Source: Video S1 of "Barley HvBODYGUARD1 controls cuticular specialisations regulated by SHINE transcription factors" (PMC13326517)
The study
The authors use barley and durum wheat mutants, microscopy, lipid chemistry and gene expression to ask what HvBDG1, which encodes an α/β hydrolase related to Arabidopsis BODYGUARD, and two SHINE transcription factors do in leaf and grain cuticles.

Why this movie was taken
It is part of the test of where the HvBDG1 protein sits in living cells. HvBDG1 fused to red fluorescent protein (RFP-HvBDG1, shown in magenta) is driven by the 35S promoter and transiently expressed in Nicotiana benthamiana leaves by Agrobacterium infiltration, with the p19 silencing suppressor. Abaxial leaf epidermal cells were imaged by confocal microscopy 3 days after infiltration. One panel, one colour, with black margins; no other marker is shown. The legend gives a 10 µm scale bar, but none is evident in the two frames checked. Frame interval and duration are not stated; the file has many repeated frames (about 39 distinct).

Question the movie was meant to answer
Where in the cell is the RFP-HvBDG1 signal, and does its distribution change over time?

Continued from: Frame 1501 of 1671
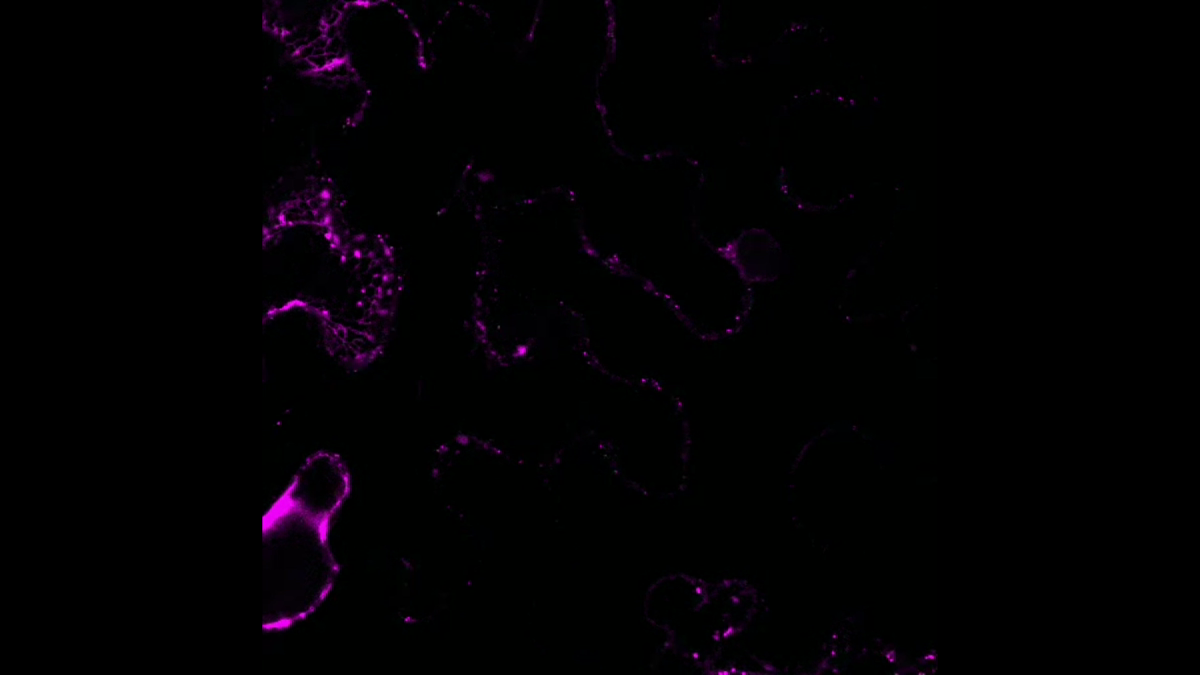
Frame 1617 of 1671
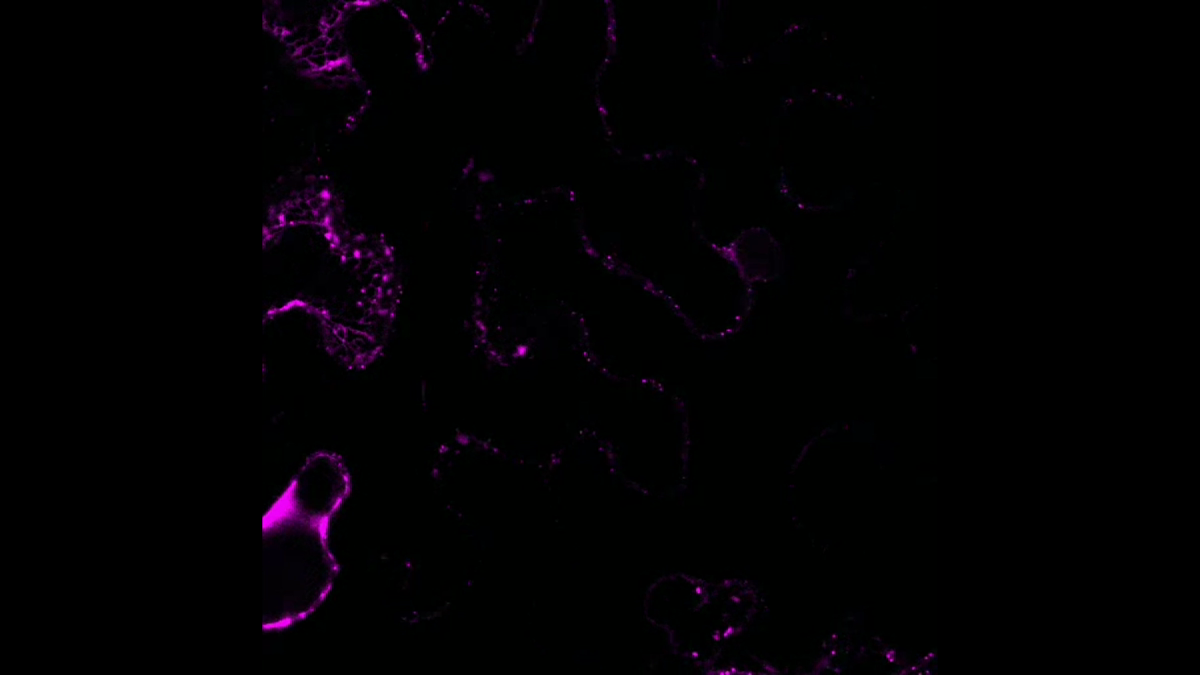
The brightest cell keeps moving RFP-HvBDG1-bearing cytoplasm out of the middle of the band and into the corners beside its vacuole. The larger marginal pool fills into a broad wedge with a sharp tip, and its thin tongue up the lobe is slightly shorter. The opposite pool spreads slightly inward, while the strand below it thickens toward the anchored punctum and a separate bright segment forms on the lobe's flank. These opposing changes within one cell fit streaming, and the presumed nucleus looks unchanged. Both dark vacuolar regions stay dark.

The two puncta below the mesh-bearing cell leave view, and spots later appear at that cell's lower tip; whether they are the same bodies can't be told. A thin thread tipped by a punctum extends near a neighbouring cell's margin, then vanishes, while another lengthens in the dark area where isolated puncta had passed; both are probably transient cytoplasmic strands. The large bodies and cortical ER mesh persist. RFP-HvBDG1 thus stays in an ER-like network plus mixed puncta, with no net shift to the wall, though weak or quenched wall signal can't be excluded.

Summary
Streaming, probably actin-myosin driven, keeps the thin peripheral cytoplasm of these pavement cells moving around large vacuoles and redistributes RFP-HvBDG1 within it. The movie holds 29 distinct time points at an unknown interval, so rates are unknown. From frame 1 to 1617, the protein marks a cortical mesh typical of ER, which keeps its main layout while individual strands remodel. Small puncta move around this mesh: they line up along a cell margin by 289, disperse by 405, and repeatedly enter and leave dim paths between 753 and 1617, where faint threads sometimes show. Larger bodies stay anchored, and about half the bright spots on the mesh are still in place at the end, against about an eighth elsewhere, so the puncta are probably a mixed population.

In the brightest cell, two marginal pools are separate at frame 1, joined by a narrow band by 177, a haze at 405 and a broad band at 753 and 1329. By 1617 the band's middle has thinned and one pool has become a large wedge. The cell's signal in this section rises by over 40%, while the mesh-bearing neighbour's falls about 5%. Cytoplasm probably moved in from other depths or from beyond the field as well as around the vacuole; local focus change or new protein could add to this. The vacuole interiors stay largely dark.

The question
The movie answers this partly. RFP-HvBDG1 looks mainly intracellular, in an ER-like cortical network plus puncta (clearest at frames 1, 405 and 1617), with a faint rim around a probable nucleus. Its fine distribution changes constantly as puncta move (289, 753, 1157) and cytoplasm shifts (1329 to 1617), but the overall pattern holds, with no net move to the wall or vacuole.

The paper's companion movie, with the ER marker HDEL-GFP, supports the ER reading: ER tubules in the expressing cell carry about three times the RFP signal of a neighbour's equally bright ER, and about 90% of puncta lie within roughly 0.2 µm of ER, against 37% of shifted positions. Without Golgi, plasma membrane or wall markers the puncta remain unidentified, and thin cytoplasm hides the difference between cell edge and wall. Arabidopsis BODYGUARD has been described as extracellular (work cited in PMC2760142). Strong 35S expression or the RFP tag could retain or misroute the protein, so secretion of native HvBDG1 isn't excluded.

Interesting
First, large bodies stay anchored while small puncta travel, and one anchored body brightens by about half between frames 1 and 1617. They could be growing aggregates or ER-anchored sites beside mobile Golgi or post-Golgi carriers. I'm confident of the difference in motion, not of identity. Golgi, trans-Golgi and ER markers, weaker expression, and tracking with latrunculin B would test this.

Second, the brightest cell's pools look smooth, without resolved mesh or puncta, and grow into a wedge by 1617. They may be thick ER-rich cytoplasm, or cytosolic protein or cleaved RFP; near-saturated signal could hide structure. I'm moderately sure that cytoplasm moved. Unsaturated z-stacks over time, free-RFP controls and immunoblots for cleavage would help.

Third, the probable nucleus's rim fades on the side away from the cell margin by about 753, long before signal gathers where the nucleus meets that margin (peaking soon after 1329). One therefore need not feed the other: the nucleus may shift through the section, and ER or cytoplasm may collect beside it later. I have low confidence in either; z-stacks with nuclear and ER markers would separate them.

